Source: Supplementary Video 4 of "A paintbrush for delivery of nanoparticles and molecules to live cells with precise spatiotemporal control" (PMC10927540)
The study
The authors build a pair of glass micropipettes ("μkiss"), one injecting and one aspirating, so that a reagent stays in a tiny flow envelope and touches only a chosen part of a live cell. They try it with several reagents.

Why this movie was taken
It tests delivery of a drug to part of one cell. A COS-7 cell expresses α-tubulin fused to pmEGFP, so the microtubules fluoresce (shown in blue to white). Demecolcine (27 µM), a membrane-permeable drug that acts on microtubules, is delivered to the region inside the white dashed outline. Single panel, close-up, live imaging at about 22 °C. A label says whether μkiss delivery is on or off; it is off in the first and last frames. The printed clock runs from 0 to 484 s over 45 frames, about 11 s apart if evenly spaced. Scale bar 2 µm.

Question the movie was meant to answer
How, if at all, do the microtubules inside and outside the outlined region change over time in relation to drug delivery?

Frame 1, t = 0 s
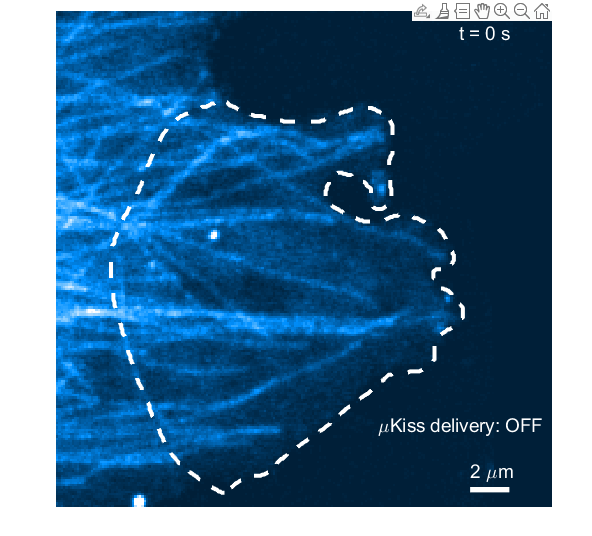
The microtubules of this COS-7 cell form an intact array that extends from the denser network of the cell interior into a thin, lobed protrusion. Each is a polymer of αβ-tubulin dimers, and pmEGFP-α-tubulin marks both polymer and free dimers, so the diffuse haze between filaments probably includes the soluble pool. In such cells, plus ends mostly face the periphery and alternate between growth and shrinkage. They grow by adding GTP-tubulin and shrink when the stabilising GTP cap is lost, probably more slowly at 22 °C than at 37 °C.

With delivery off, microtubules fan out from the base of the protrusion. A strong central track, probably several microtubules bundled together, runs almost to the outer lobes, while some thinner filaments fade out short of the edge. One frame cannot show which ends are growing. The compact bright spots are not identifiable, perhaps tubulin aggregates.

Demecolcine binds tubulin at the colchicine site; the drug-bound dimers disrupt growth at microtubule ends, favouring net disassembly. Exposing only the outlined protrusion asks whether polymer is lost there while the interior array survives. Confinement is not guaranteed, because drug that enters the cell, and the tubulin it binds, can diffuse inward through continuous cytoplasm, and a filament crossing the outline could shorten from its exposed end.

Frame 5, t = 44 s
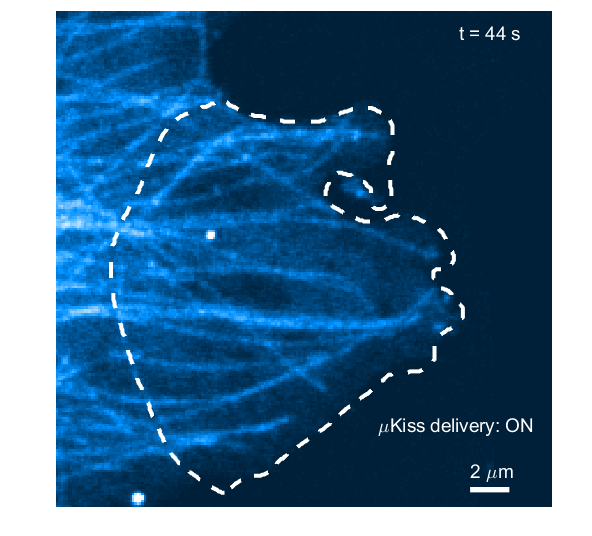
The microtubule array is still turning over normally, and delivery has only just begun: it was off through 33 s and on by 44 s, so the drug has had at most about 11 s to act. Inside the outline, one filament diverging from the central track lengthens outward in uneven steps and crosses the oblique filament below it. Its tip advances about 4 µm, roughly 0.1 µm/s overall and faster in the last interval, which suggests plus-end polymerisation with pauses, though sliding or a filament coming into focus could contribute. Outside, another filament comes to line the concave cell margin, so both regions are dynamic before treatment.

The network shows no clear net loss on either side. Between 33 and 44 s, a mid-protrusion filament becomes more curved and the small tubulin-containing tip of the upper lobe shifts into the neighbouring gap. The delivery flow may have pushed the thin edge, but motor forces or membrane movement could do the same. Neither change amounts to depolymerisation, so this interval serves as the baseline.

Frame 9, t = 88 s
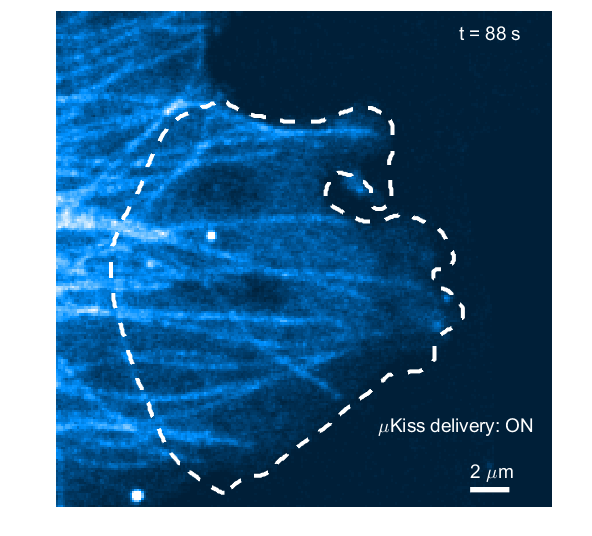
Demecolcine has probably begun shifting the protrusion toward net disassembly, with polymer lost first from its outer tips. With delivery on throughout, the strong central track withdraws from the outer lobe from about 55 s, shortening by roughly 4-5 µm by 88 s. The filament serving the neighbouring upper outer lobe loses its outer stretch between 66 and 88 s, and the lowest filament also draws back. Loss from the ends suggests plus-end shrinkage: drug-bound tubulin hinders regrowth, so ordinary catastrophes are less often rescued.

The response is uneven. The diverging filament that was growing at about 0.1 µm/s now gains only about 1 µm, as if nearly paused, while a mid-protrusion filament straightens and reaches further outward. At 88 s a bundle entering from the upper base of the protrusion brightens and extends inside the outline, so polymer can still be added or moved in. The haze between filaments strengthens by about a tenth, but most of that rise is shared with the array outside, so it says little about released pmEGFP-tubulin. Outside the outline the array stays dense, so loss is so far largely local, although normal turnover could explain any single retraction.

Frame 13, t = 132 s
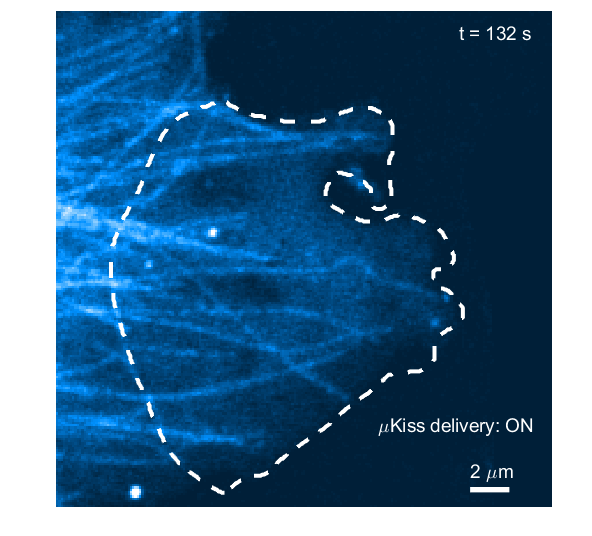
The protrusion continues to lose microtubule polymer, filament by filament. The central track that left the outer lobe loses most of its remaining brightness between 88 and 110 s, leaving a single thin filament along its path. The inner part of the filament that served the upper outer lobe keeps shortening toward the upper base, by another 5-6 µm from 88 to 121 s (nearly 0.2 µm/s), then regains about 1.5 µm by 132 s. Its end-on retreat fits plus-end depolymerisation, and the late reversal shows that rescue is still possible.

The diverging filament is essentially stalled, as expected if drug-bound tubulin poisons its end, though an ordinary pause looks the same. Other microtubules persist or grow: those in the upper lobe still reach its tip, and the lower strand of the upper-base bundle gains about 2 µm between 121 and 132 s. Over the same step, the mid-protrusion filament that now reaches the outer edge buckles, so it is under compression, probably from motors, edge movement or flow.

Outside, the array remains dense. Its brightness falls back to about its starting level after a rise earlier in delivery, together with the protrusion, so a focus shift explains it better than bleaching.

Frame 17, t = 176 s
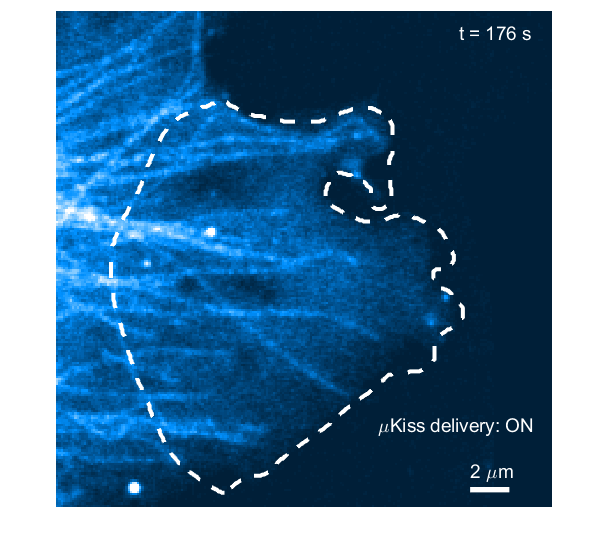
Net disassembly in the drug-exposed protrusion is now removing whole filaments. The oblique microtubule crossed by the diverging filament is still long at 143 s, then shortens from its outer end to a stub near the protrusion base by 176 s, losing roughly 9 µm at about 0.25 µm/s. A second filament above it largely disappears between 154 and 165 s. Neighbours stay sharp, so defocus is unlikely; plus-end shrinkage without rescue fits best. The buckled filament loses its outermost 4-5 µm by 176 s, leaving a hooked tip and the outer lobes nearly empty of polymer.

Survival is still uneven. The diverging filament remains stalled, the thin filament left along the old central path holds its length, and the upper-base bundle keeps the ground it gained. Upper-lobe microtubules are fewer than before delivery, but some persist and curl at the tip as the small neighbouring tip draws inward, perhaps because the edge there is retracting. Lost microtubules can raise RhoA-driven contractility in other cells (PMC7399486), but flow could also bend them. Outside, the upper array remains dense.

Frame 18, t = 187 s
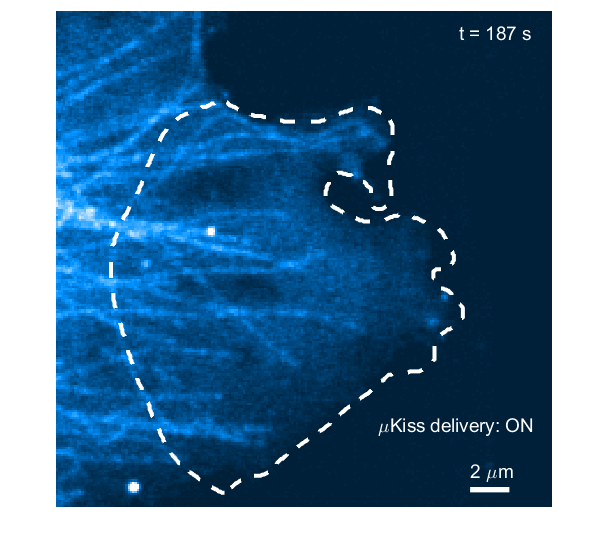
The diverging microtubule has switched from a long stall to rapid shortening. Its outer end draws back along its own path by about 3 µm in 11 s, roughly 0.3 µm/s, much like the oblique filament earlier. This fits a plus end that drug-bound tubulin kept from growing until it lost its stabilising cap, though an ordinary catastrophe would look the same. Shortening from the tip argues against severing along the filament.

Other ends retreat too. The hooked tip of the once-buckled filament loses nearly 2 µm, and the filament left along the old central path loses about 1 µm. The lowest and upper-lobe filaments persist, so ends still switch at different times.

The array at the protrusion base and just outside the outline also looks thinner, but the whole field, inside and out, dims by roughly a tenth in this one step. A small focus or illumination change is therefore enough to explain it, and this interval alone gives no evidence that disassembly has spread beyond the outline.

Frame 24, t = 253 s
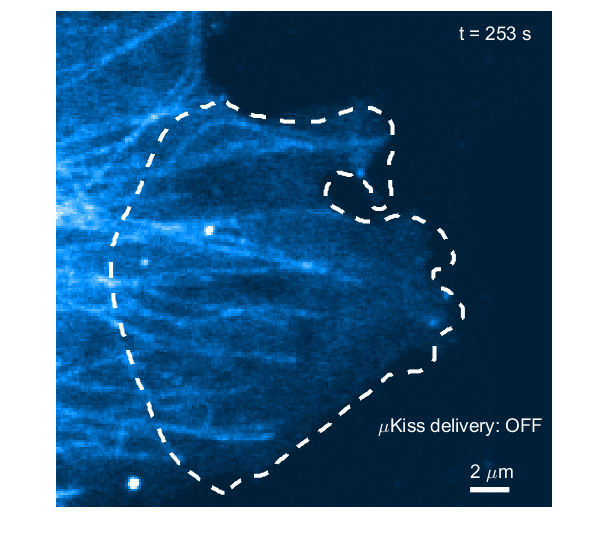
The protrusion's microtubules shift from mostly one-way loss to a mix of shrinkage and limited growth as delivery ends, between 209 and 220 s. The diverging filament finishes disassembling first, while drug is still arriving, and is essentially gone by 209 s. By then a thin filament above the upper-base bundle is already lengthening. It gains about 2 µm by 231 s, so its growth cannot be credited to drug removal alone.

After switch-off, the bundle and the straightened remnant of the once-buckled filament form one track, whose faint leading strand reaches about 2 µm further out by 253 s. This may be early recovery: demecolcine binds tubulin more reversibly than colchicine, and drug can diffuse out of the cell. Yet the filament along the old central path loses roughly 2.5 µm by 253 s, and the outer lobes stay almost empty. The lowest bundle, present throughout delivery, now resolves into a straight filament.

Outside, the upper array is sparser, with about a quarter less filament length per area than at the start, and the array next to the midline base has lost about half. Overall brightness is unchanged, so bleaching does not explain it, and the upper strands that remain are sharp. Drug spreading inward or filaments that cross the outline shortening from their exposed ends probably do. Meanwhile the upper lobe's margin spreads slightly beyond the outline.

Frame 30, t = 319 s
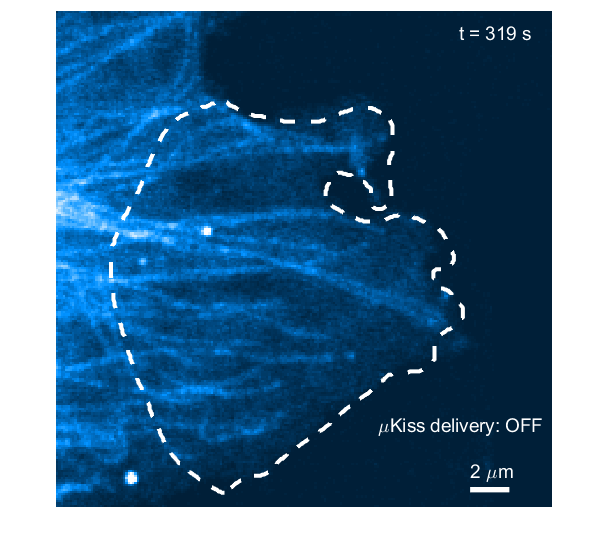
The protrusion now shows net microtubule regrowth, about 100 s after delivery stopped. From 253 to 319 s the strand leading the track from the upper base lengthens by about 5 µm, slowly at first and fastest around 297-308 s, until it enters the lower outer lobe. It reaches the lobe that the original central track had left, but by a new path from a different part of the base. Its average, roughly 0.08 µm/s, is close to the pre-drug rate of 0.1 µm/s, as expected if drug-free GTP-tubulin is again adding to plus ends while demecolcine dissociates and washes out. Filaments above and below this track also become more distinct. The haze between them barely changes relative to the array outside, so the frames do not show the free-dimer pool being drawn down.

Recovery remains uneven. The straight filament in the lower protrusion breaks up by 264 s, leaving curled pieces, and the upper-lobe bundle loses 1-2 µm between 297 and 308 s, while a new strand enters that lobe along the concave margin. Outside, more strands are resolved, chiefly next to the midline base, so polymer may be returning there too, although a focus change could contribute. A faint process now extends beyond the lower outer lobe.

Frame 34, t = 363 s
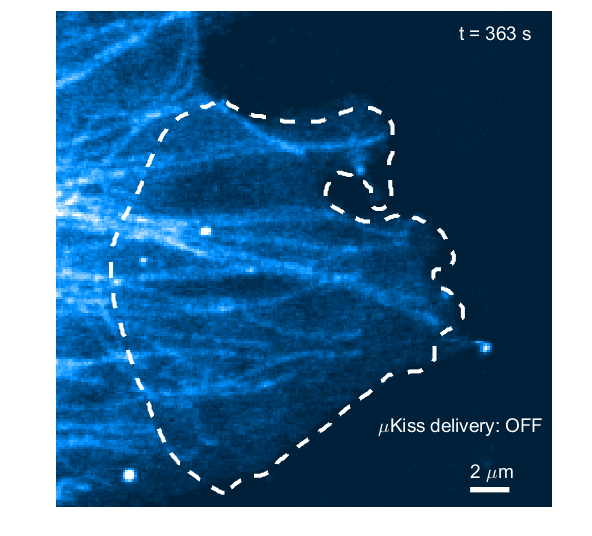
The protrusion's array is still rebuilding, now mostly by adding microtubules along existing tracks. At its base, the brighter stretch of the regrown track lengthens outward in steps, by about 1.5 µm in 44 s. This probably means more microtubules polymerising beside it, though sliding or bundling would look similar. The track's outer end holds its position in the outer lobe. In the upper lobe, the strand entering along the concave margin brightens and advances, and the older bundle regains the 1-2 µm it had lost, again reaching the lobe margin. Faint strands extend toward the upper of the two outer lobes. Such extension fits plus-end growth as the pool of drug-bound tubulin falls.

Turnover continues: the curled pieces in the lowest part of the protrusion persist to 352 s, then largely fade by 363 s, leaving that area sparse. The haze shows no clear further fall, so it gives little support for dimers re-entering polymer. Outside, interior strands look sharper, consistent with recovery or better focus. A compact bright spot appears by 363 s at the tip of the faint process beyond the lower lobe; its identity is unclear.

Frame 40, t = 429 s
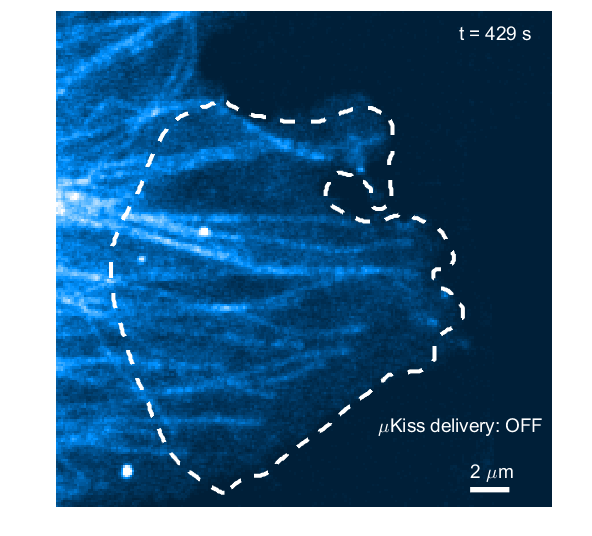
The protrusion keeps regaining polymer more than 200 s after switch-off, but its filaments still turn over individually. Beside the regrown track, the brighter stretch extends about 2.5 µm outward, mostly between 374 and 407 s. That is about 0.08 µm/s, matching the earlier regrowth, which supports plus-end growth along the track, though sliding is not excluded. The strand along the concave margin advances into the upper lobe, a strand from the upper base strengthens, strands toward the upper outer lobe sharpen, and by 429 s a straight filament occupies the lower protrusion that had emptied.

Losses continue too. The older upper-lobe bundle fades to roughly half between 385 and 396 s along its length while a faint strand still reaches the lobe margin, so some of its microtubules probably disassembled and at least one survived. Recovery thus probably reflects more frequent regrowth rather than an end to catastrophes. The strand to the lower outer lobe fades by 407 s while the track now runs toward the notch between lobes; it may have swung sideways or been replaced.

Outside, more strands are distinct in the upper and middle interior, suggesting recovery or better focus, whereas those beside the lower protrusion become fewer. The bright spot beyond the lobe vanished by 374 s, so it was not lasting polymer.

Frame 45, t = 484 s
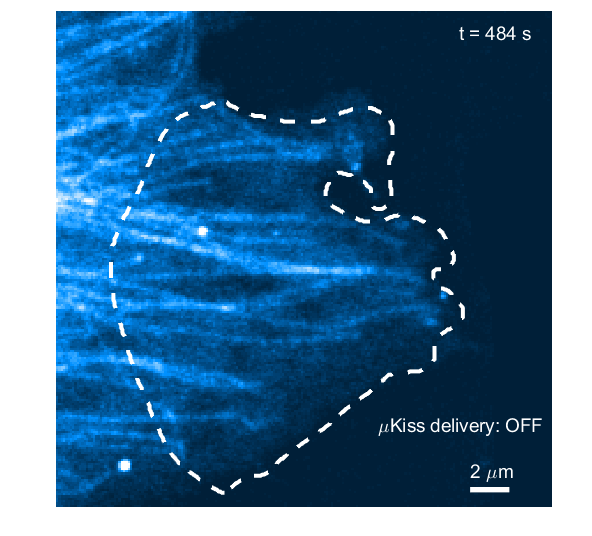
The protrusion ends the movie with a largely rebuilt, still dynamic microtubule array, about 270 s after delivery stopped. Along the regrown track, the brighter stretch advances outward by roughly 6 µm in 55 s, about 0.1 µm/s and close to the pre-drug growth rate. This best fits plus-end growth beside an existing microtubule, with little drug-bound tubulin now limiting it, though sliding could contribute. The strand from the upper base reaches the upper lobe by about 451 s, while the older bundle there disappears by 440 s and the oblique strand fades. A filament also reaches toward the lower outer lobe, and an oblique one persists in the lower protrusion from 440 s.

Turnover continues: a curved lower filament largely disappears, and the straight one below it becomes hooked and fragmented. Filament length per area in the outer and middle protrusion is close to or above its starting level, but the lowest part remains clearly sparser. Recovery thus restores polymer largely along new paths. Outside, the array remains dense, and its upper and midline parts are back near their starting density. The sequence supports mostly local, reversible disassembly, although earlier thinning beyond the outline suggests imperfect confinement, and this movie has no flow-only control.

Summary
Microtubules in this COS-7 protrusion constantly gain and lose αβ-tubulin at their ends, so their lengths depend on the supply of dimers able to polymerise. Before delivery (0-33 s) filaments filled the protrusion, and one grew at roughly 0.1 µm/s. Demecolcine delivery began between 33 and 44 s. It binds tubulin and, from other work, poisons growing ends. Net loss followed from about 55 s, filament by filament: the central track withdrew and then collapsed, the filament above it retreated at nearly 0.2 µm/s, an oblique filament shrank at about 0.25 µm/s between 143 and 176 s, and a long-stalled filament then shortened at about 0.3 µm/s. By 187 s the outer lobes were nearly empty, and filament length per area in the outer protrusion had fallen by roughly 70%. Some filaments survived, and a bundle from the upper base even lengthened. Delivery stopped between 209 and 220 s. Mixed growth and loss gave way to net regrowth by about 319 s, at 0.08-0.1 µm/s. By 484 s much of the protrusion was repopulated, largely along new paths, while individual filaments still shrank. Drug unbinding and washout probably allowed this.

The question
Inside the outline, microtubules were lost from their outer ends during delivery (compare 0, 132 and 187 s) and regrew after it stopped (363 and 484 s). Loss was incomplete, some growth occurred during delivery, and the lowest part stayed sparse. Outside, the array stayed dense overall, but by 253 s filament density had fallen by about a quarter in the upper array and about half next to the midline base, later and less completely than in the outer protrusion, and both recovered by the end.

The movie answers the question partly. The timing of loss and recovery inside is clear, but protection outside is not complete. Overall brightness did not fall, so bleaching is an unlikely cause; drug spread, shortening of filaments that cross the outline and focus changes are hard to separate. In the paper's latrunculin movie, actin breaks down across the whole treated cell while its neighbour is largely spared, so a drug's effect can spread within one cell. One cell without a flow-only control cannot fully assign the loss to demecolcine.

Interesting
1. Filaments under the same delivery had different fates: some upper-lobe microtubules persisted and the upper-base bundle lengthened, while the oblique one vanished by 176 s. They may be more stable, or simply less exposed. The difference is clear, its cause unknown. Staining for acetylated or detyrosinated tubulin, alongside a fluorescent tracer of the flow, could separate these.

2. The original central track was not rebuilt along its full path. Its outer lobe was reached instead by a track from the upper base that had begun growing under drug, and the bright stretch of that track advanced about 6 µm between 429 and 484 s. Surviving microtubules may guide new ones. I am moderately confident of growth, but sliding is possible; EB3 comets or photobleached marks would distinguish them.

3. Compact bright spots shift slowly toward the interior or along the cell by unequal distances, about 0.6 µm in the protrusion and 2 µm near its lower base from 0 to 484 s, and the concave margin draws back by a similar 0.6 µm. Yet the upper lobe spreads beyond the outline from late in delivery and a faint process extends beyond the lower lobe by 253-264 s, so the edge does not simply contract. Microtubule loss might raise RhoA contractility, as in other cells (PMC7399486). Confidence is low, since drift and flow may contribute. Beads on the glass, a RhoA sensor, ROCK inhibition and drug-free flow would test this.

